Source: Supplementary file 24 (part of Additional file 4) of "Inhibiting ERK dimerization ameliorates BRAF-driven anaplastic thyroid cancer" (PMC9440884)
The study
The authors treat four human anaplastic thyroid carcinoma cell lines, two with BRAF mutations (8505c, OCUT2) and two with RAS mutations (CAL62, HTH83), with DEL-22379, described as an inhibitor of ERK dimerization, or with the MEK inhibitor U0126, and test effects on signalling and tumour-related behaviour.

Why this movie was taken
It is one of 16 scratch-wound movies, one per cell line and condition (DMSO vehicle, DEL-22379 at 1 or 2.5 µM, U0126 at 10 µM). The file is not labelled; from file order it is probably HTH83 with 2.5 µM DEL-22379, but line and treatment are unsure. A confluent monolayer was treated with mitomycin C for 2 h to halt proliferation, scratched, washed, and filmed in 10% serum. Single panel, transmitted light, no fluorescent marker. 25 frames; recordings lasted about 20–24 h, but the frame interval is not stated and no clock or scale bar is visible.

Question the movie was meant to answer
Do the cells move into the cell-free gap under this condition, and how far and how fast?

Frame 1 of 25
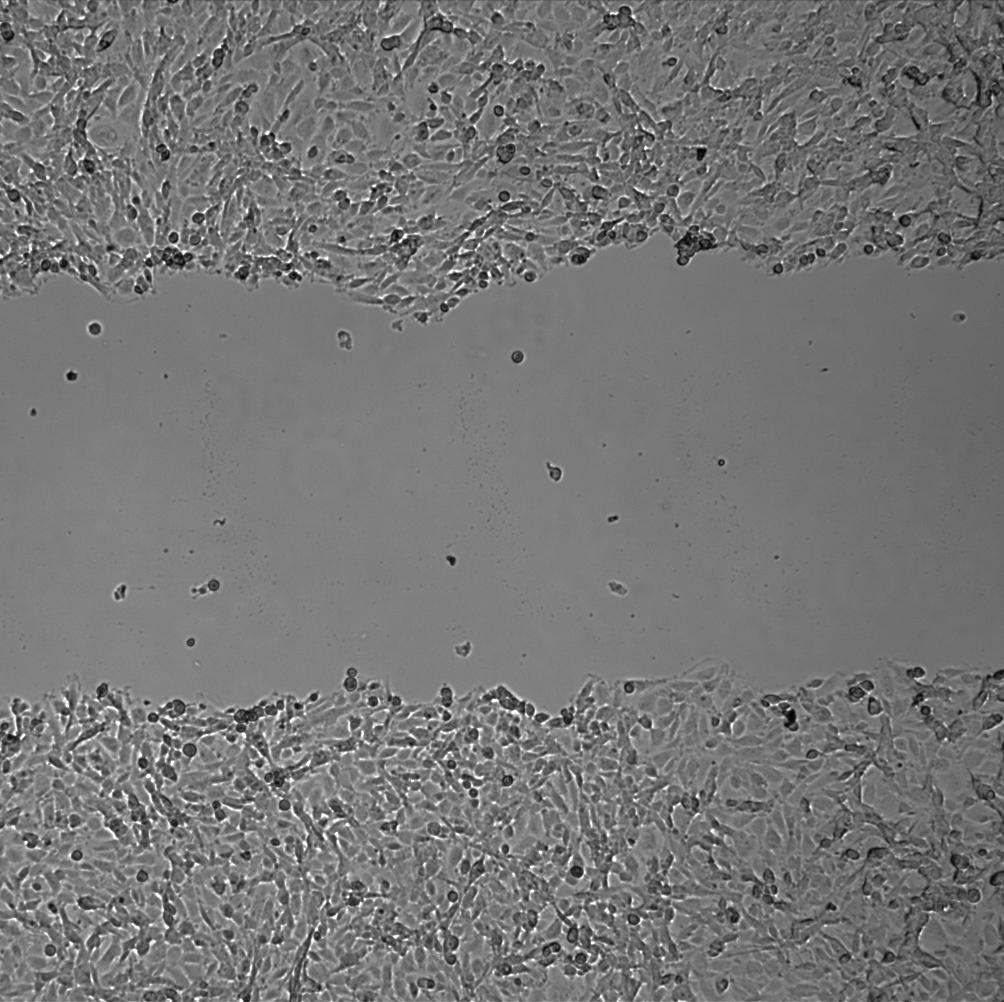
Two sheets of anaplastic thyroid carcinoma cells face each other across a scratch that has removed the cells between them. The cells are mostly spindle-shaped or polygonal and locally aligned, the mesenchymal look expected of this dedifferentiated cancer. Losing neighbours on one side normally releases edge cells from contact inhibition: Rac- and Arp2/3-driven actin pushes out lamellipodia, new integrin adhesions grip the substrate, and myosin pulls the cell body forward. In other cell types, ERK supports this by acting on adhesion and contractility proteins and by switching on motility genes; in mammary tumour cells, ERK2 dimers are reported to be needed for migration (PMC12692606). Oncogenic RAS or BRAF feeds that pathway in these lines, so the experiment asks whether blocking it slows invasion of the gap. Which condition this unlabelled file shows is not known; vehicle is as possible as an inhibitor. Mitomycin C crosslinks DNA, so closure should mainly reflect migration rather than division.

The wound is still fresh: the gap spans roughly two-fifths of the field height and holds only scattered rounded cells and fragments, probably dislodged by the scratch. Round cells also cluster along both margins, perhaps injured or partly detached; a still frame cannot tell these from dying cells. Most of the front is ragged and compact, but a few edge cells, chiefly on the lower sheet, already extend thin protrusions. Whether these become sustained advance is not yet known.

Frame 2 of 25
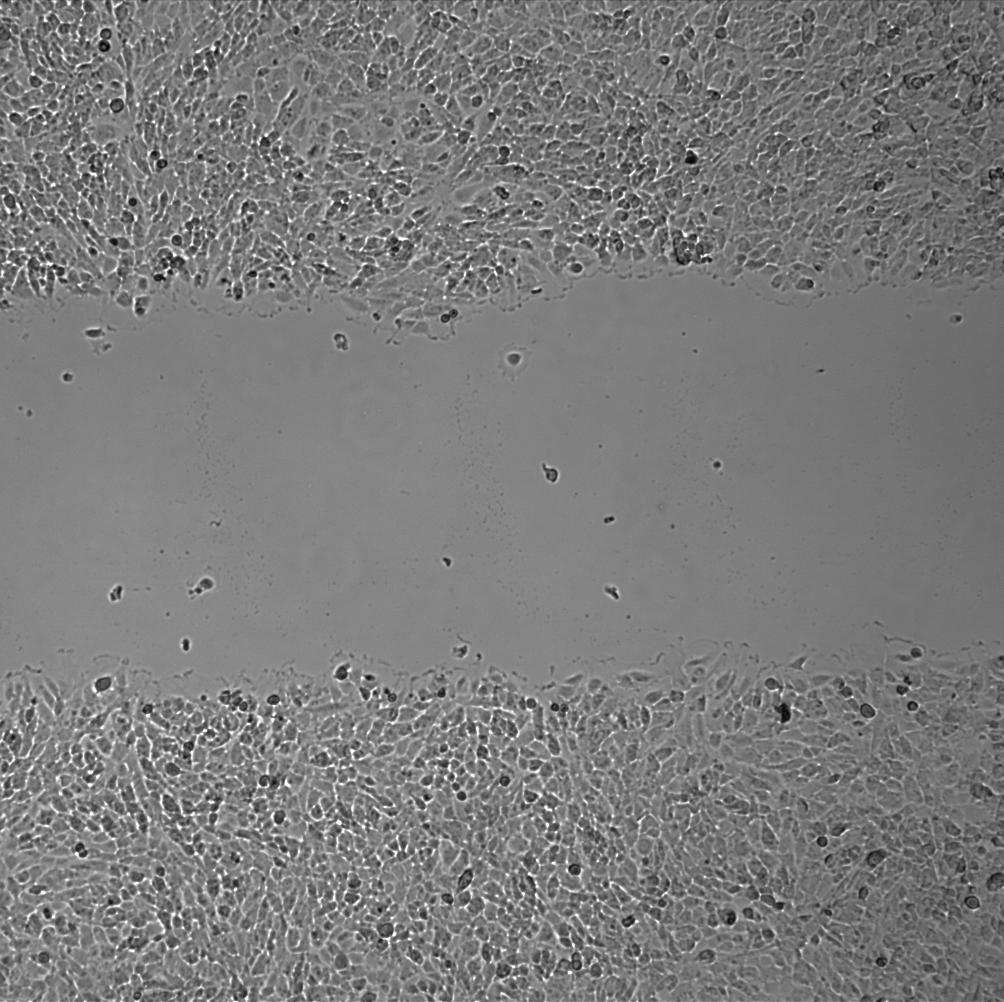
Cells along both margins have switched to active protrusion. Almost the whole front now carries broad, thin lamellipodia with dark, ruffled rims, where frame 1 showed only scattered thin extensions. Rac- and Arp2/3-driven actin assembly probably powers this, released by the free edge and encouraged by serum. The gap has narrowed by roughly a tenth, but mostly because lamellae reached forward; cell bodies moved less, so this is early spreading more than sustained migration. If an ERK inhibitor is present, it has not blocked this step.

Behind the edge, the sheets now look more uniformly polygonal and closely packed, with fewer dark, shrunken cells, suggesting recovery from handling, though a focus shift may exaggerate this. The strongly spindle-shaped look in frame 1 was therefore probably partly transient. Many rounded cells at the margins are gone, having respread or detached. In the gap, one round cell has spread a thin skirt around itself, so at least some dislodged cells are alive; most other fragments stay inert.

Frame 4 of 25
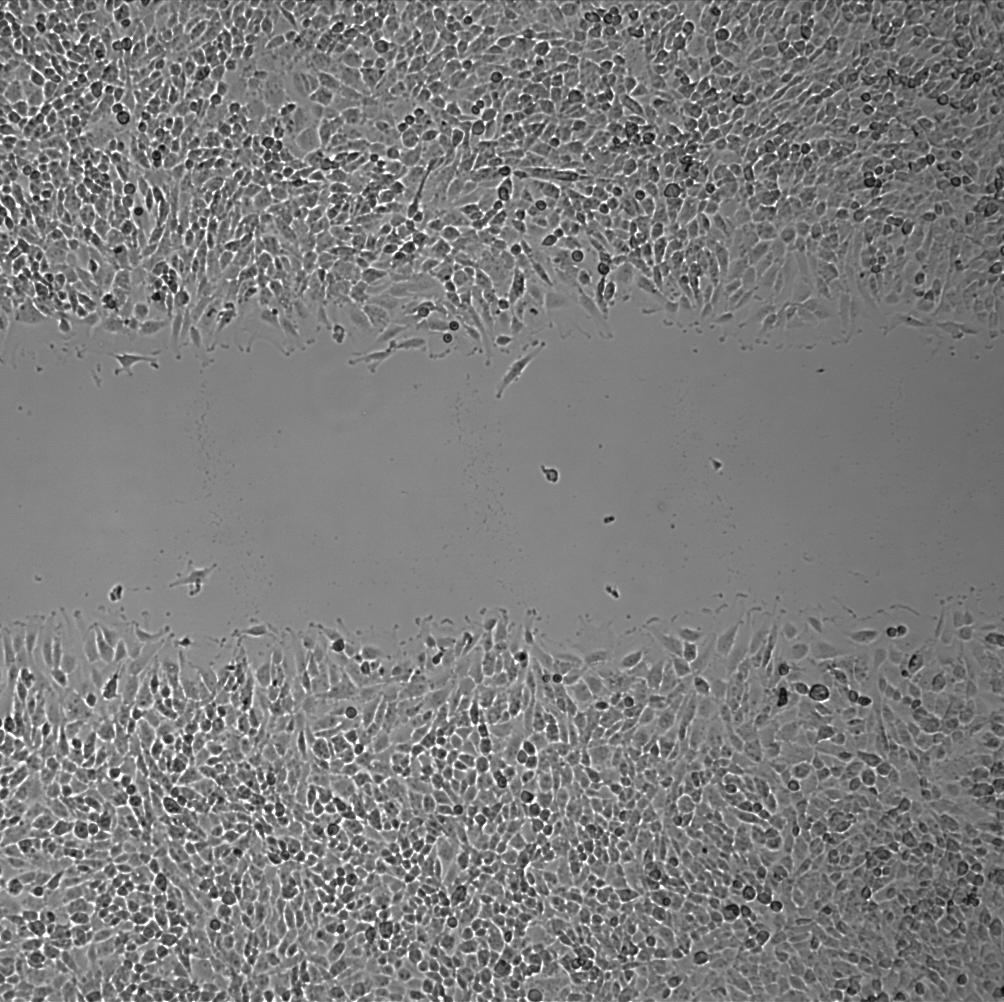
The edge cells have moved from spreading to true migration: their bodies now follow the lamellae into the gap on both sides, and the gap has lost roughly a further quarter of its frame 2 width. Many front cells have elongated toward the gap and loosened from one another, and the cells a few rows behind are stretching the same way. This suggests that front-rear polarity, and probably pulling through the remaining cell contacts, is spreading inward, so the sheet advances as a loose mesenchymal stream. Any ERK inhibitor present has not stopped this, though without the control its slowing effect cannot be judged.

In the gap, the round cell with the skirt has become a spindle near the upper sheet, and other rounded cells have become stellate, confirming they survived the scratch. They may help fill the space.

More dark, rounded cells appear within the sheets. They could be dying, crowded upward, or entering mitosis despite mitomycin C; focus may also contribute.

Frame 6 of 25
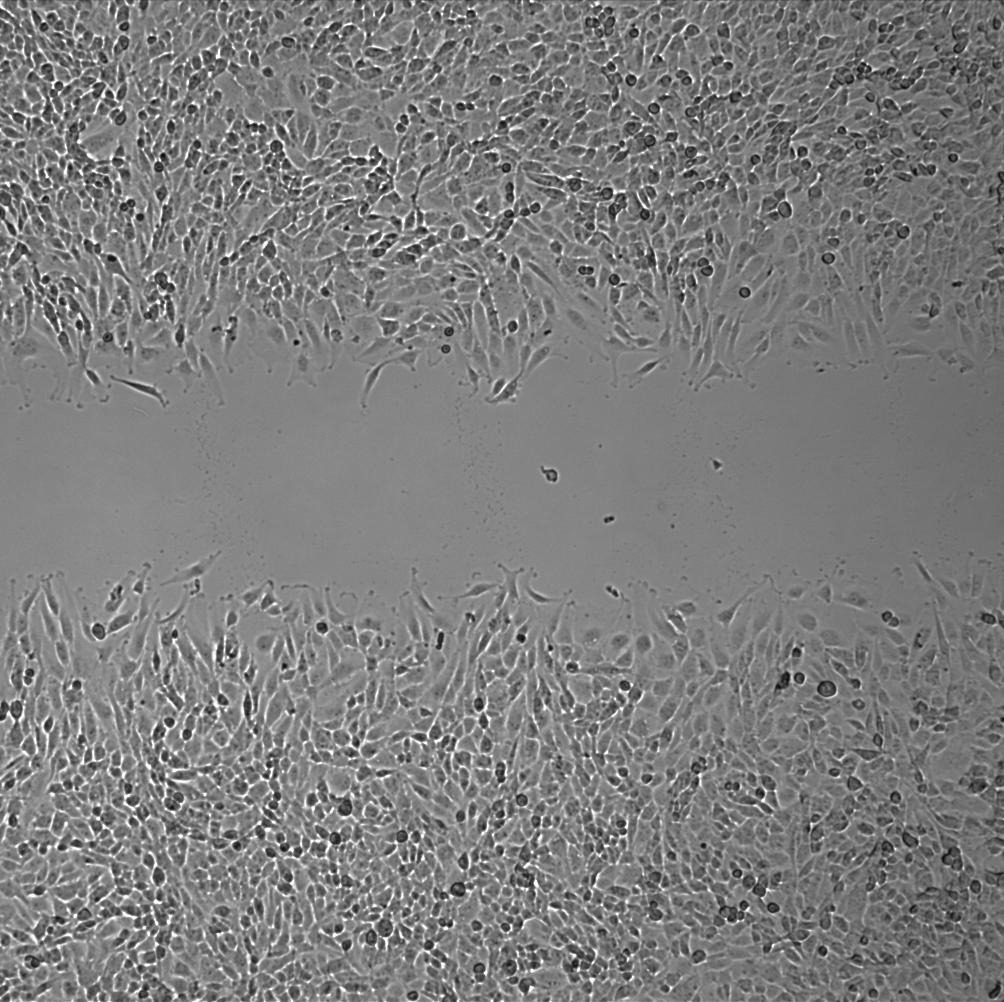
Both sheets are now migrating persistently: the gap has lost nearly another quarter of its frame 4 width, with the two fronts contributing roughly equally. Many cells in the first several rows now lie lengthwise toward the gap and are more widely spaced than those deeper in, so the sheets are probably thinning as leading cells crawl and followers are drawn along or freed from crowding. In the lower sheet, spindle cells converge into small pointed streams, each tipped by cells with forked, ruffled protrusions, while neighbouring stretches lag. That unevenness fits loosely coupled mesenchymal migration. If the drug is present, it still permits polarity and traction.

The surviving isolated cells elongated but moved little, and the fronts have caught up with most of them, so they contribute less to closure than I suggested. The inert central fragments stay put.

One large rounded cell near the lower front stays round throughout, arguing against a brief normal mitosis there; arrest or injury is possible.

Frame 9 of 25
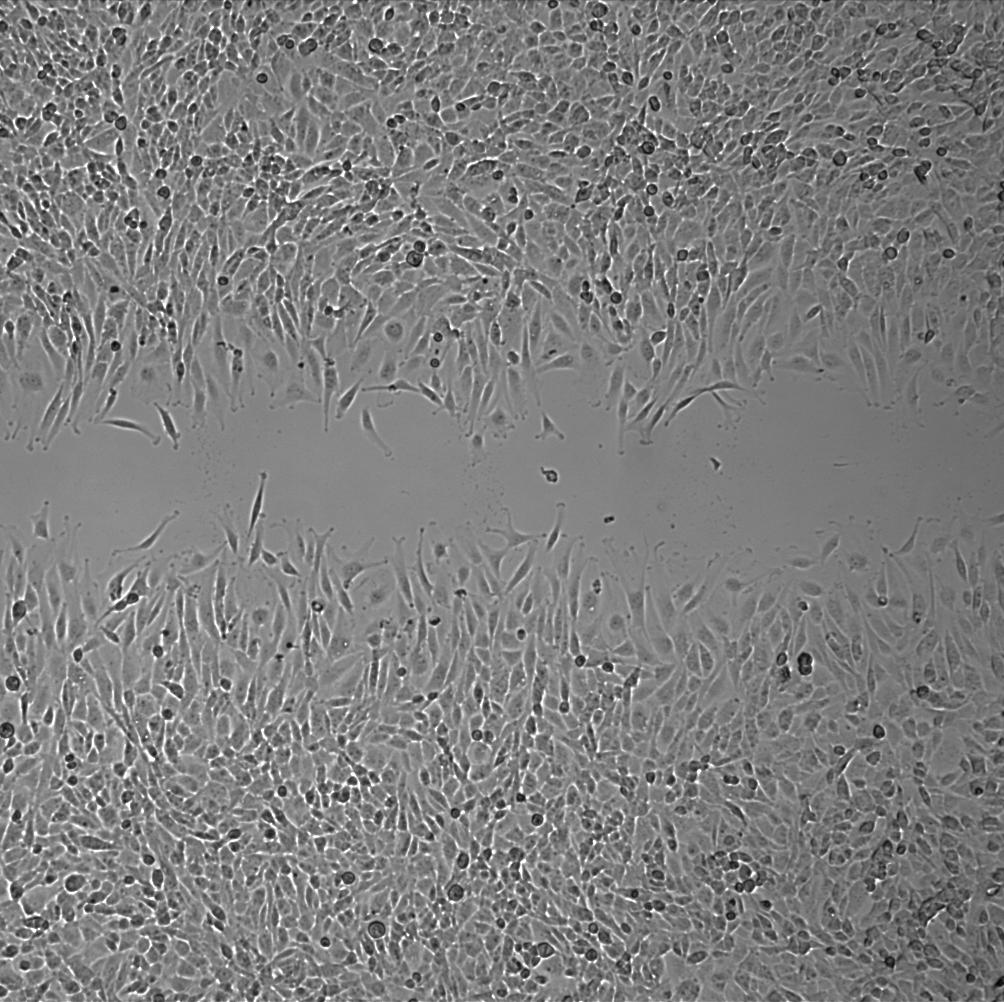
Leader cells are now breaking contact with the sheets while the sheets keep advancing. From the lower sheet, a spindle cell has pushed beyond its neighbours, its narrow body stretched toward the opposite front, and several separated cells lead the upper sheet. Their loose, changing contacts suggest weak cell-cell adhesion, typical of mesenchymal migration. Between the spindles, broad flat cells with visible nuclei have spread over newly available substrate, so closure combines crawling with spreading.

The gap has lost roughly two-fifths of its frame 6 width over three frames, with both sides contributing. Per-frame advance is similar to, or slightly below, that of frames 4–6, so migration has not stalled. If an inhibitor is present, these cells still keep their direction and traction, perhaps through Rac, Src or PI3K signalling.

The large round cell near the lower front has probably divided. It stayed a single sphere through frame 7 and became two touching, smaller cells of similar size at frame 8, which still sit together now. It had been flat at frame 3 and round from frame 4, so it spent about four frames rounded: mitosis was delayed, but mitomycin C did not prevent cleavage.

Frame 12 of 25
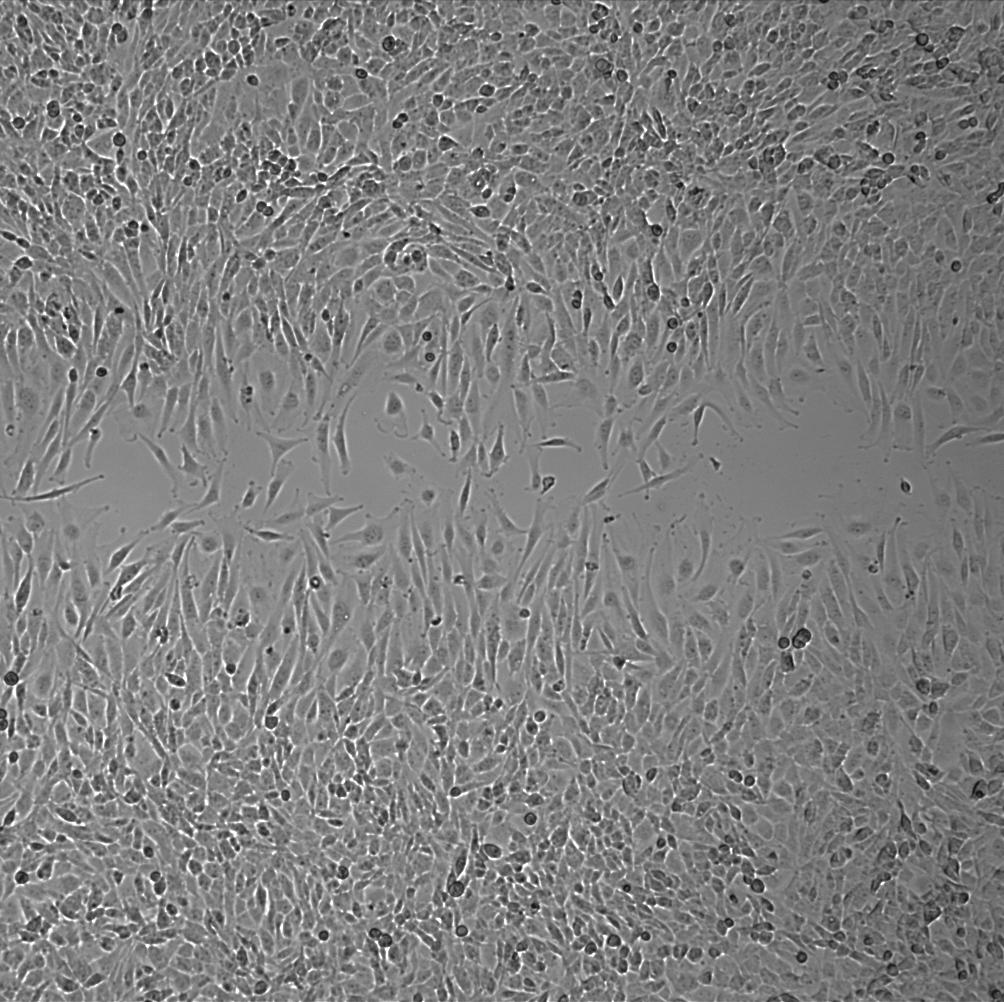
The two fronts have begun to meet, so invasion of the gap is passing into patchy bridging. Scattered spindle and stellate cells now span the left and central stretches, nearly touching or contacting cells from the opposite side, while the right stretch remains an open channel, at about 70% of its frame 9 width. The upper front has dispersed most: its leaders moved out singly and left bare substrate behind them, which supports weak cell-cell cohesion.

Several leaders now lie along the gap rather than across it. Contact inhibition of locomotion, in which a cell retracts and repolarises on meeting another, could explain some of these turns, but others sit in open space and may simply be wandering. Migration shows no sign of stalling, so any drug present still permits it.

The two round cells left by the probable division near the lower front have moved forward with the sheet, still pressed together and increasingly overlapping, without flattening. Normal daughters usually respread soon after cleavage, so these may have been damaged or failed to separate fully.

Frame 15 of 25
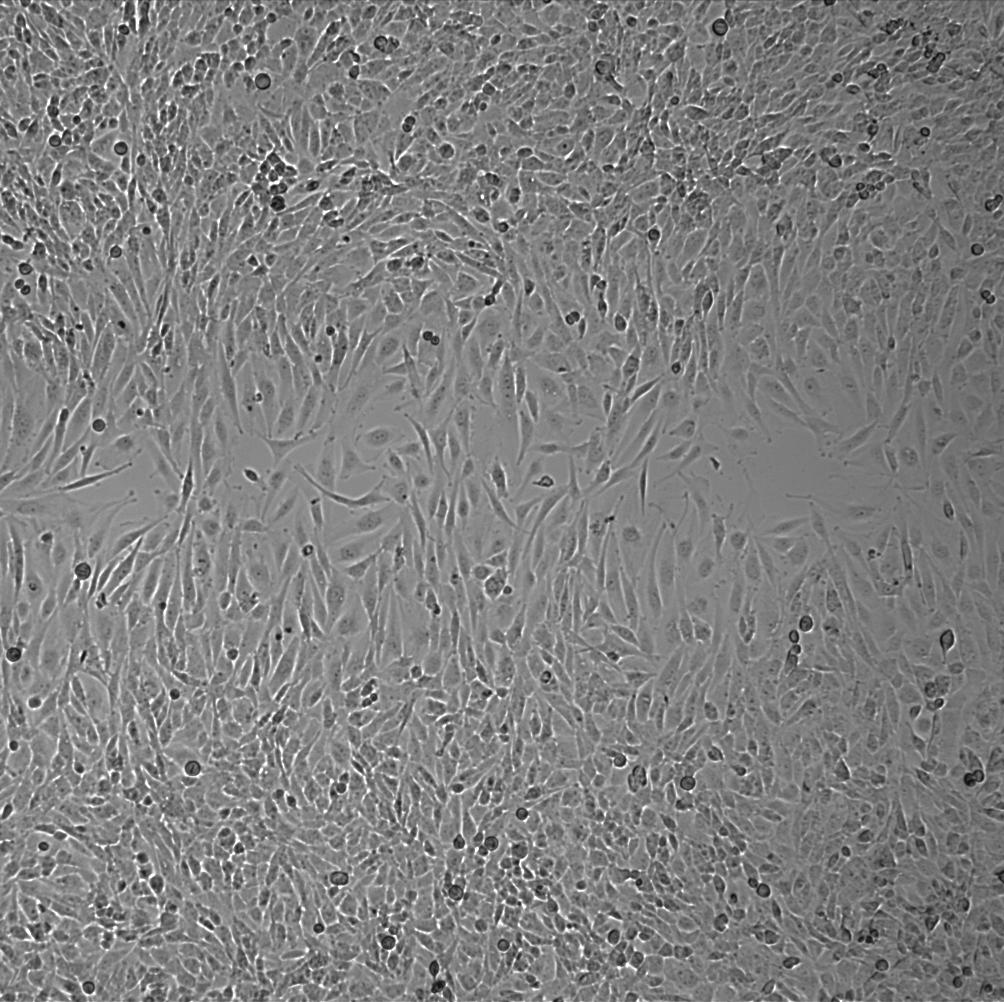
The two sheets have merged across the centre and much of the left, so only a small left pocket and the right channel, now roughly two-thirds of its frame 12 width, remain open. Migration therefore continues, whatever the treatment. Cells in the merged zone mostly lie parallel to the direction of advance and appear to interleave; a few lie crosswise. Contact inhibition of locomotion therefore probably turns only some cells, and weak cohesion may let others slip past. They remain sparse, with broad flat cells among the spindles, so the sheets have bridged the wound without restoring the original density.

Several large, round, textured cells now stand out. In the lower sheet, one rounded from a flat cell within a single frame and another from a compact oval cell; the second holds a dark internal bar. This fits mitotic rounding despite mitomycin C, though neither has divided; detachment or early death is also possible. Of the pair near the lower front, only one round cell can be followed from frame 13, beside a smaller round neighbour that was already separate. The other may have flattened, slipped beneath it or rejoined it, so the outcome of that division is unresolved.

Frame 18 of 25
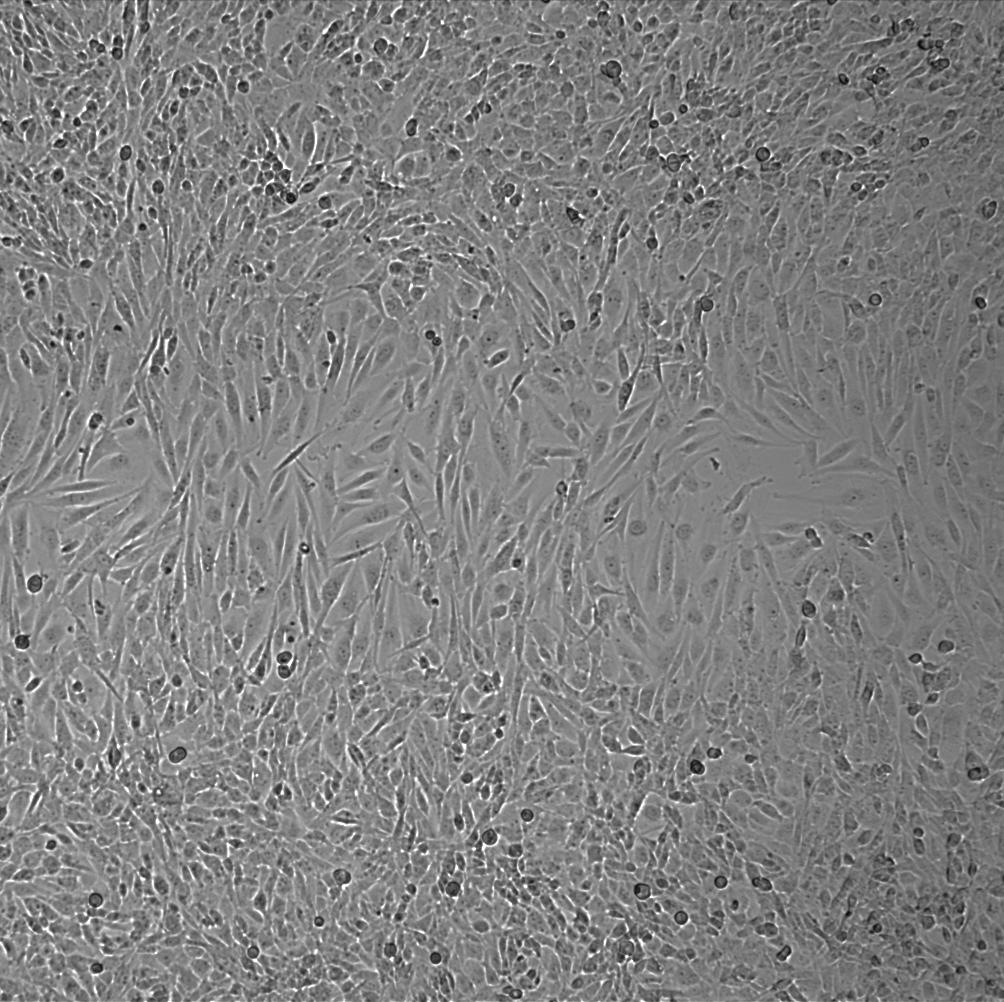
The invading sheets are now joining into one sparse layer, with migration shifting from closing the wound to packing the merged zone. Spindle cells have filled most of the left pocket, and the right channel is reduced to a small bare patch with a few cells stretching into it. At the left pocket and left of centre, groups of cells lie along the former gap. Contact repolarisation or sideways crawling into leftover space could explain this; elsewhere cells still point across.

Some cells have escaped the mitomycin C block. In the lower sheet, a flat cell rounded up in one frame and became a tight pair of smaller round cells in the next. Below the right channel, another drew in from a flat shape, was a sphere at frame 16, a pair of round bodies with a smaller fragment at frame 17, and two separate cells now, as expected of division. A third, the round cell noted at frame 15, kept its dark bar, resembling a metaphase plate, for three frames and has now elongated, suggesting delayed anaphase. The division below the right channel lies on newly covered ground near the old margin, but such events are too few to fill a wound this wide, so migration still explains most closure.

